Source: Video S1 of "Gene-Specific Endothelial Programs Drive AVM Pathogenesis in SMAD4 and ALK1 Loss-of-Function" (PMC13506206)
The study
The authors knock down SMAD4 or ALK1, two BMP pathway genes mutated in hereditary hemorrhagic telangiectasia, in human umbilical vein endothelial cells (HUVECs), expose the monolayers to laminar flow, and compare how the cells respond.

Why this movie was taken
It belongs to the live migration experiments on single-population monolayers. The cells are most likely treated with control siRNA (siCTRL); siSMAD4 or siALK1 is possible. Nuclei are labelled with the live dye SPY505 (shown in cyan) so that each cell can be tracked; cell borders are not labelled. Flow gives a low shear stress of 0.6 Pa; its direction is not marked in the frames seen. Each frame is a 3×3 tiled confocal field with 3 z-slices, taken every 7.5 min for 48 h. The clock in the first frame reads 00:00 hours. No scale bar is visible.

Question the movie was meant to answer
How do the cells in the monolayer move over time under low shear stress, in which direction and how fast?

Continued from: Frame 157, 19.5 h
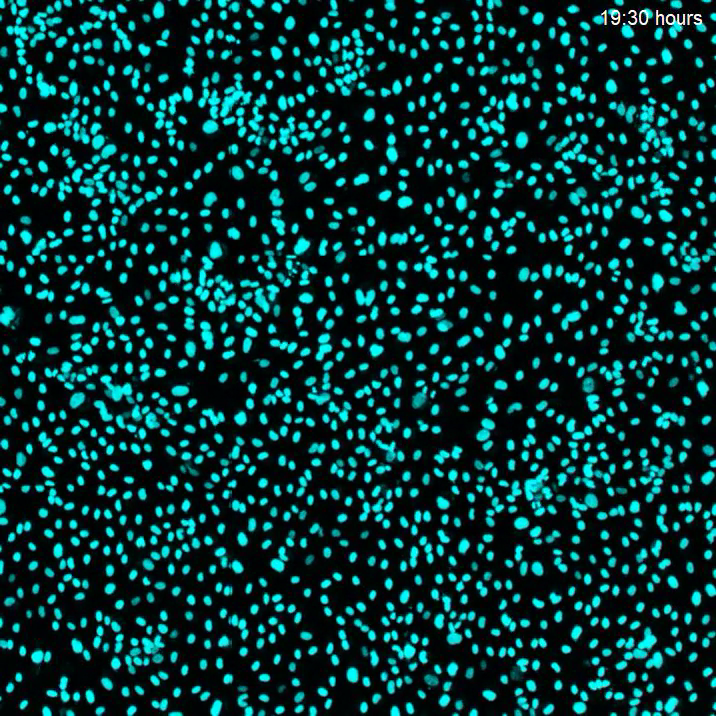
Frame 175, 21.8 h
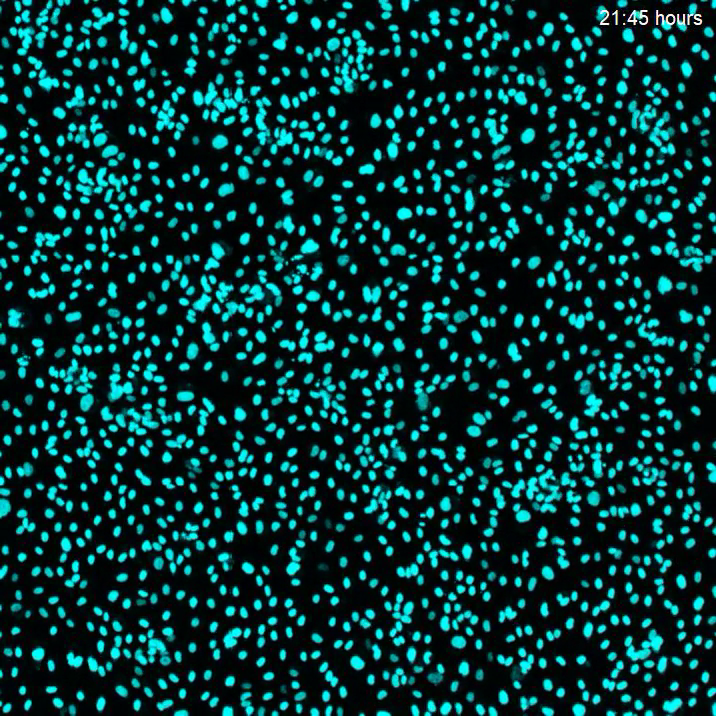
The endothelial cells keep their strong rightward bias, about 84% of tracked nuclei shifting that way, while slowing further to a typical 4–5 µm per hour on the earlier size assumption. The V-shaped pair and many scattered large nuclei advance by half to one ordinary nuclear length in 2.25 h, and a pale nucleus right of mid-sheet covers nearly two. The stacked pair continues obliquely the opposite way by about one, so even a widely shared polarity has long-lived exceptions. Without the flow direction, shear and collective packing remain rival causes.

Two large-nucleus cells left of mid-sheet draw closer while a nearby upright file breaks up. Near the top, cells leave a sparse patch, bordered by an arc of spaced nuclei; spread bodies may still cover it.

Beside the mid-left knot, fine bright specks become more numerous from about 20.6 h and persist, with a smaller group appearing below. Fragmenting nuclei in dying cells are likely; crowding may promote this death, but isn't shown to cause it. Nuclear alignment crosswise to the drift holds, with 55% of axes within 30° of that direction.

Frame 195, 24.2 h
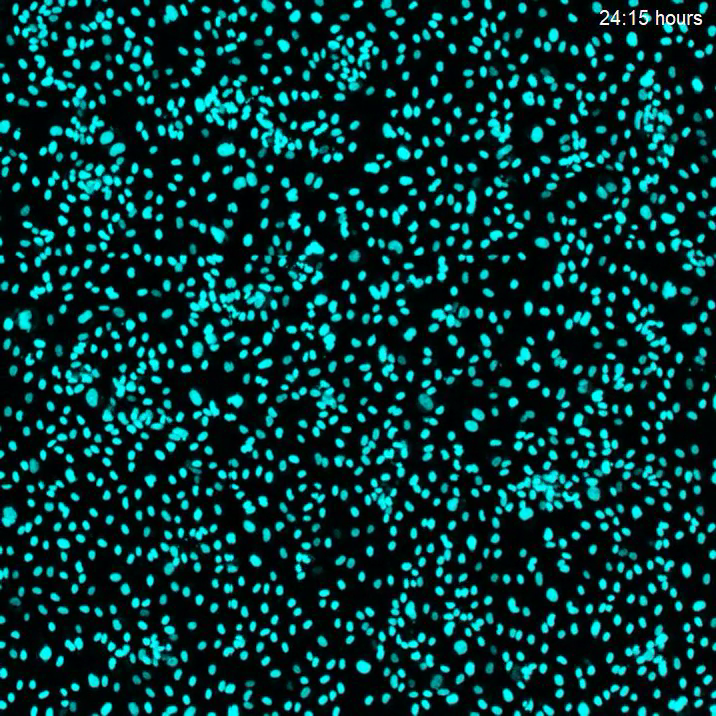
The endothelial cells hold their rightward bias, about 80% of tracked nuclei still shifting that way after several hours, which fits a sustained cue better than a brief shift in packing. The V-shaped pair and scattered large nuclei in the left half advance steadily by about one ordinary nuclear length in 2.5 h, roughly 5–6 µm per hour on the earlier size assumption. The typical cell now covers under 4 µm in an hour, against about 9 at 6–9 h, and the decline since then has been gradual. Maturing junctions may restrain the cells. One pale nucleus right of mid-sheet instead travels mainly upward, and the stacked pair, previously moving against the bias, nearly stalls. Shear remains a candidate, but flow direction is unknown.

Packing still turns over: right of mid-sheet, several small nuclei gather against an almost stationary pale nucleus, forming a new knot, so knots aren't only remnants of seeding. Specks beside the mid-left knot persist, consistent with uncleared fragments of dead cells. Over half of nuclear axes still lie within 30° of the direction crosswise to the drift, so nuclear alignment is being maintained.

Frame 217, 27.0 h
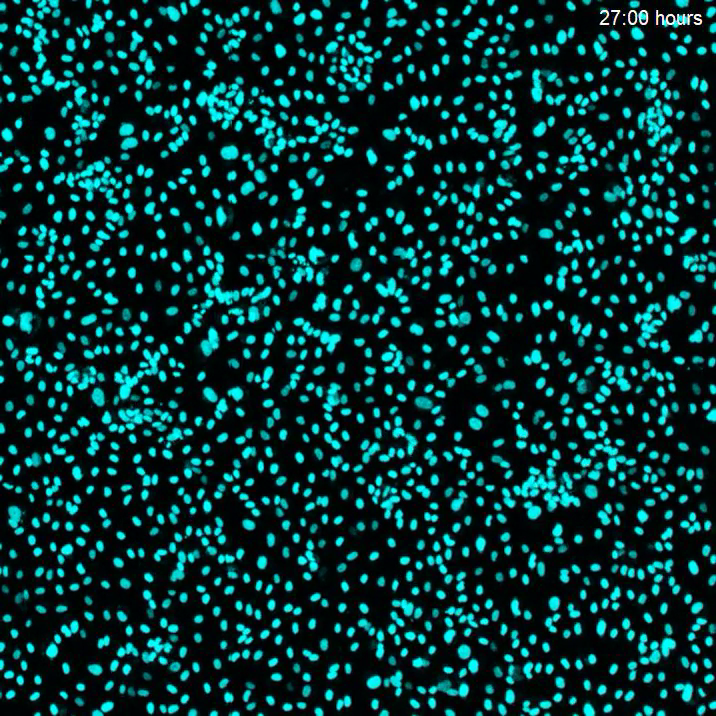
The endothelial cells hold their rightward bias for another 2.75 h, with about 78% of tracked nuclei shifting that way, so a sustained polarity cue remains plausible. Many large-nucleus cells, including the V-shaped pair, advance by about half to one and a half ordinary nuclear lengths, roughly 3–8 µm per hour on the earlier size assumption; the typical cell covers about 3 µm in an hour, so the slowing continues. Others barely shift, and one left of mid-sheet travels mainly upward. Shear remains only a candidate without the flow direction.

Packing keeps turning over. The mid-left band rearranges into an upright file joined to a short row, and this angled group lasts to the end, suggesting lasting cohesion or compression. A small rosette near mid-sheet narrows and loosens, while a loose chain near the right edge tightens. Sparse zones widen below an upper knot and right of mid-sheet; stretched cell bodies probably cover them, but true gaps are possible. Specks beside the mid-left knot persist, so clearance of dead-cell fragments appears slow. Nuclear axes keep their modest preference for lying crosswise to the drift.

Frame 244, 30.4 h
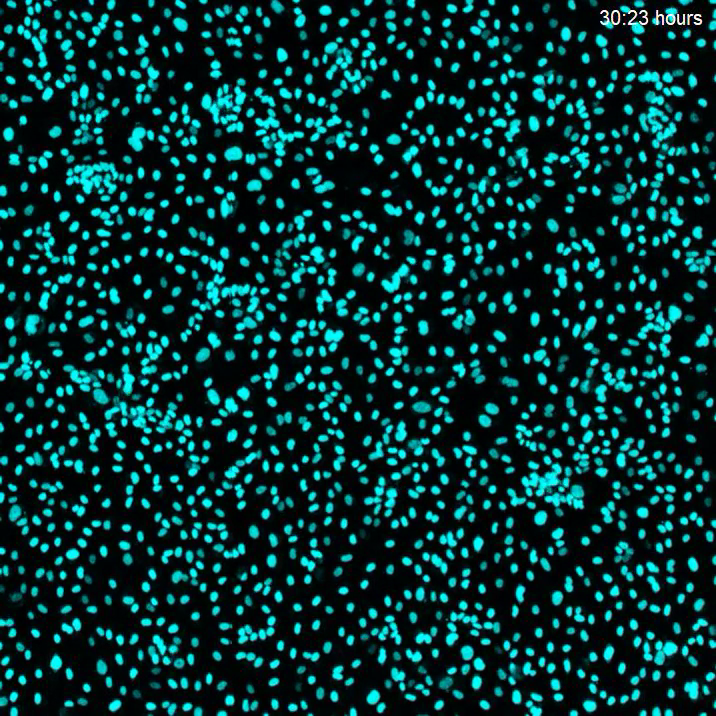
The endothelial cells keep their rightward bias, about 77% of tracked nuclei shifting that way, while the slowdown deepens. The V-shaped pair, the paired large nuclei beside the right-hand sparse zone and several scattered large nuclei advance only about half to one ordinary nuclear length in 3.4 h, roughly 2–4 µm per hour on the earlier size assumption. Maturing junctions or stronger matrix adhesion could restrain them. Added crowding is less likely, because the number of nuclei in the field has not risen. A large nucleus left of mid-sheet instead drifts down and left, and a pale one near the centre hardly moves, so guidance is still not uniform.

Local packing keeps changing. The mid-left angled group loosens late in the interval, and a short file right of it breaks into small clusters, so their cohesion is reversible. The upper-left knot compacts meanwhile, and the sparse zone in the upper middle widens, consistent with cells redistributing under local tension. Specks beside the mid-left knot persist, suggesting slow removal of dead-cell fragments. Nuclear axes still favour the direction crosswise to the drift, with about half within 30° of it.

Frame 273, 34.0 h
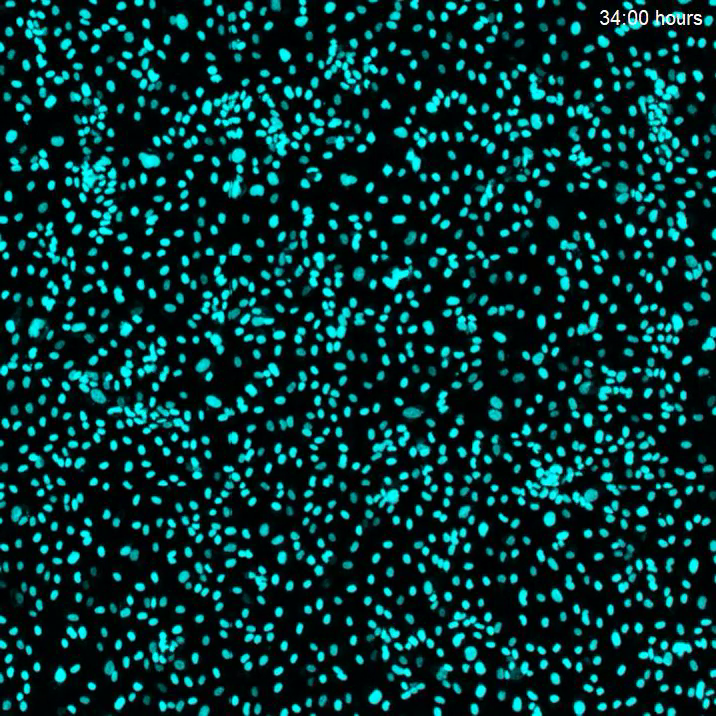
The endothelial cells stay in a slow regime, yet the rightward bias persists across the sheet: about 77% of tracked nuclei still end to the right of where they began, though by only a quarter of a nuclear length on average in 3.6 h. Direction has therefore outlasted speed, now typically under 3 µm per hour on the earlier size assumption. The paired large nuclei by the right-hand sparse zone and the large nucleus below the lower-right knot shift that way by less than one length, while a pale nucleus near the centre drifts left.

Slowing isn't a loss of motility, though. A lobed or paired nucleus moves right into the upper-middle sparse zone by nearly three lengths, about 10 µm per hour and fastest early on, and a large upper-left nucleus moves down and right, mostly after 32 h. Local room and adhesion probably set who moves.

The upper-left knot stretches into an upright column, a top-centre knot loosens as its neighbour tightens, and the mid-left band disperses. Tension along coupled cells could draw such columns. Isolated nuclei share the upright preference, so it isn't confined to the columns.

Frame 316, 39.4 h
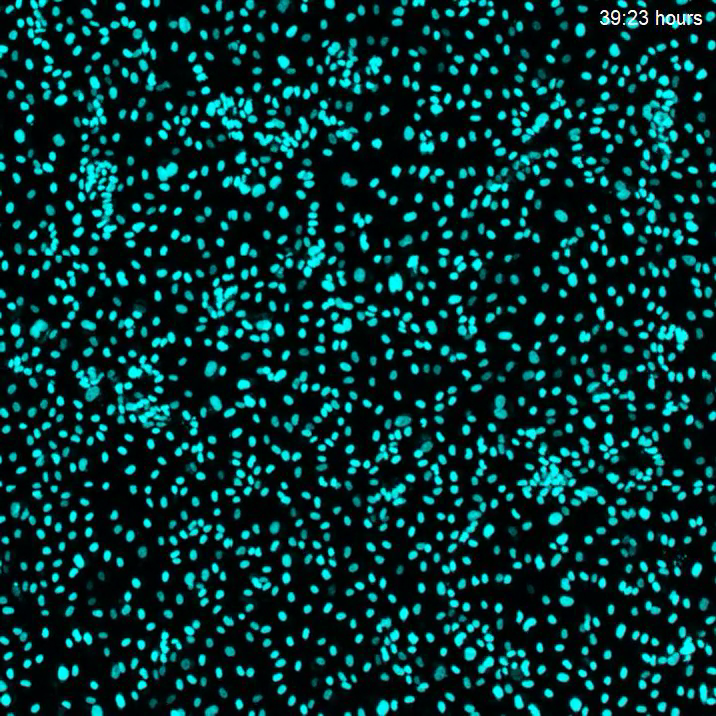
The endothelial cells stay in the slow regime, and most visible rearrangement is local packing, but the sheet still creeps rightward: about 77% of tracked nuclei shift that way, by a third of a nuclear length on average in 5.4 h. Many large nuclei move by less than one ordinary length, or about 1–2 µm per hour net on the earlier size assumption. One near the centre moves down and left, and a lobed one hardly moves. The large upper-left nucleus keeps going right and down by about two lengths, so individual motility survives.

Near mid-sheet, scattered nuclei line up from about 36.8 h into a tidy upright column, stacked side by side, while a knot tightens at its foot. A neighbouring knot compacts by about 37.6 h, then eases slightly, and a cluster to the right spreads out. Coupled cells probably squeeze together where slow neighbours resist them. The mid-left band is compact again, so its earlier dispersal was temporary.

Fine specks appear near the lower right edge at about 39 h, possibly another dying cell. About half of nuclear axes still lie within 30° of the direction crosswise to the creep.

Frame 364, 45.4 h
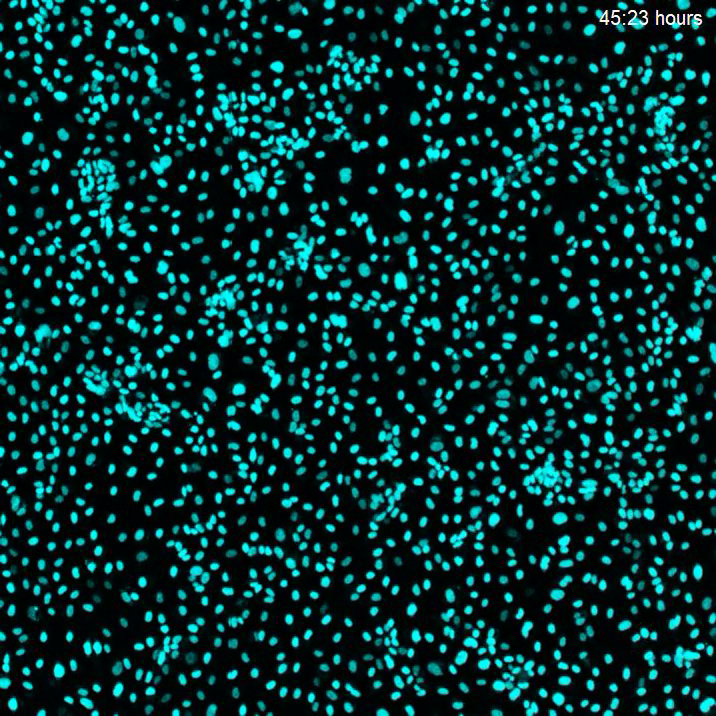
The endothelial cells now barely travel, and much of their activity goes into gathering into rounded knots. Many large nuclei shift by about half to one ordinary nuclear length in 6 h, only 1–2 µm per hour on the earlier size assumption. The rightward bias is fading but still detectable: about 68% of tracked nuclei end farther right, by under a fifth of a length on average, with others going up, down or left.

The tidy mid-sheet column shortens from about 41 h, and by the end its cells have apparently joined or left the knot at its foot, so the column was a passing arrangement. The neighbouring knot packs closer, an open arc above becomes a compact cluster, and the upper-left column rounds up. Cohesion and contractile tension probably favour such clusters, while cells around them stay evenly spaced; overlap or local crowding could look similar.

The specks near the lower right edge are gone by about 41 h, perhaps engulfed or washed away. Nuclear axes still modestly favour the direction crosswise to the drift, with 48% within 30° of it against a third by chance, though cell-body alignment can't be judged.

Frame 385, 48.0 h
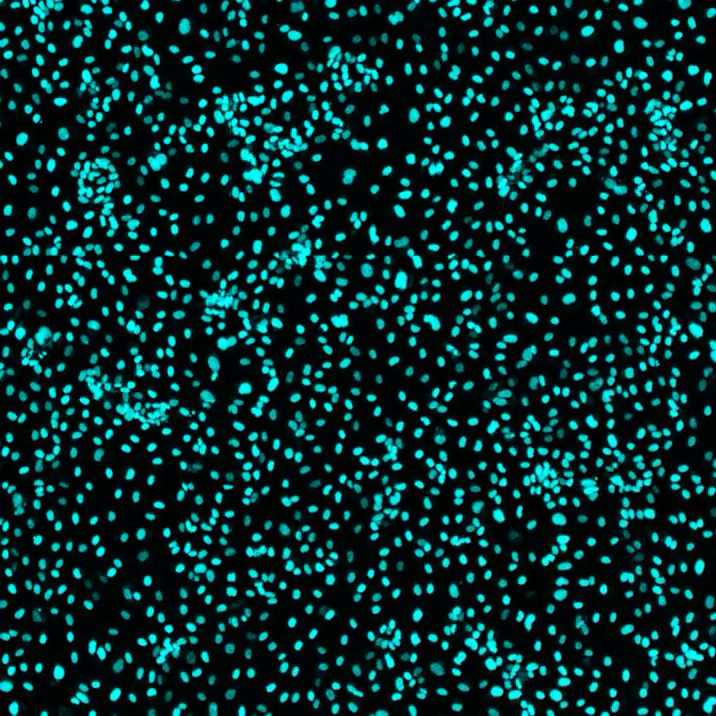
The endothelial cells end the 48 h in a slow, nearly settled state. Most nuclei shift by less than half an ordinary nuclear length in 2.6 h, and the typical cell covers about 2 µm in an hour, against about 9 at 6–9 h. Only a slight rightward lean remains, about 63% of tracked nuclei. Nuclei have become somewhat fewer since the first hours, so general crowding is unlikely to explain the slowing; maturing junctions, stronger adhesion or local crowding could.

Packing still changes locally. The upper-left knot opens into a rounded rosette, the mid-left group flattens into a denser band, and an oblique group at upper right gathers into a knot, so contractile coupling probably persists. In a small knot by the left edge, nuclei break into several bright specks in the last hour, most likely a cell dying by nuclear fragmentation.

Nuclear axes keep a weakened preference for lying crosswise to the earlier drift, 47% within 30° against a third by chance. Neither this nor the rightward bias can be credited to 0.6 Pa without the flow direction and a static control.

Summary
HUVECs form a cohesive sheet in which each cell moves by gripping the matrix and remodelling junctions with its neighbours. In other work, shear sensing polarises such cells, and BMP–ALK1–SMAD4 signalling tunes the response: HUVECs lacking SMAD4 align and polarise at a low shear that leaves control alignment unchanged (PMC10503796). SPY505 shows only their nuclei here.

The cells were most motile at about 5–9 h, when they dispersed some knots, entered sparse patches and passed one another, with a leftward lean (59–69% of nuclei). The lean vanished by 10–11 h and reversed. From 12 h more cells moved right, reaching about 85% at 16–20 h, then holding near 77% to 39 h and fading to 63% by 48 h. Speed fell steadily from about 9 h. From about 13 h nuclear axes turned crosswise to this drift; the preference peaked at 20–22 h and weakened later without disappearing. Knots kept tightening, loosening and reforming, some cells overlapped as they passed, and a few nuclei fragmented. No convincing division was seen.

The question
The movie answers how fast, and which way across the field, but not upstream or downstream. Tracking most nuclei gives a typical one-hour displacement of about 7 µm at the start, 9 at 6–9 h, 5 at 18–20 h, 3 at 27–34 h and 2 at the end; the fastest tenth reach about 17 at 6–9 h. These values assume nuclei 13.5 µm long. Movement is individual but biased, first left, then right. Specks that stay put while nuclei pass exclude stage drift as the cause of the main biases. Flow direction, a static control and a confirmed siRNA treatment are still needed. In a companion nuclear movie of the study, treatment also unconfirmed, sparser cells keep their speed, move persistently left after 24 h and align left–right, so flow probably runs along that axis.

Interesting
1. The heading reverses at about 11 h, and nuclei then lie crosswise to the movement. If flow runs left–right, this alignment is perpendicular to it, whereas another study saw parallel alignment at 1.4 Pa and perpendicular only at 8 Pa (PMC9165505). The reversal and alignment are clear; the cause is not. Marking flow, imaging Golgi and borders, and reversing the flow would test it.

2. Crowded knots persist or form anew, even at 48 h, while surrounding cells stay evenly spaced and nuclear number falls slightly. Strong adhesion, local contractility or cell overlap could cause this. VE-cadherin and actin imaging, z-stacks and mild myosin inhibition could test it.

3. Cells with unusually large nuclei are migration-competent and, at 6–10 h, move about 30% faster than those with small ones; the difference is gone by 30–34 h. Ploidy is a guess, and packed small nuclei are harder to track. Border labelling and DNA quantification would test whether size matters.

4. Small bright specks appear beside a mid-left knot from about 18.8 h and linger past 27 h, and nuclei near the left edge fragment in the last hour. This suggests cell death with slow clearance, perhaps promoted by crowding; dye or light toxicity is a rival cause. A live caspase reporter and reduced-exposure controls would help.

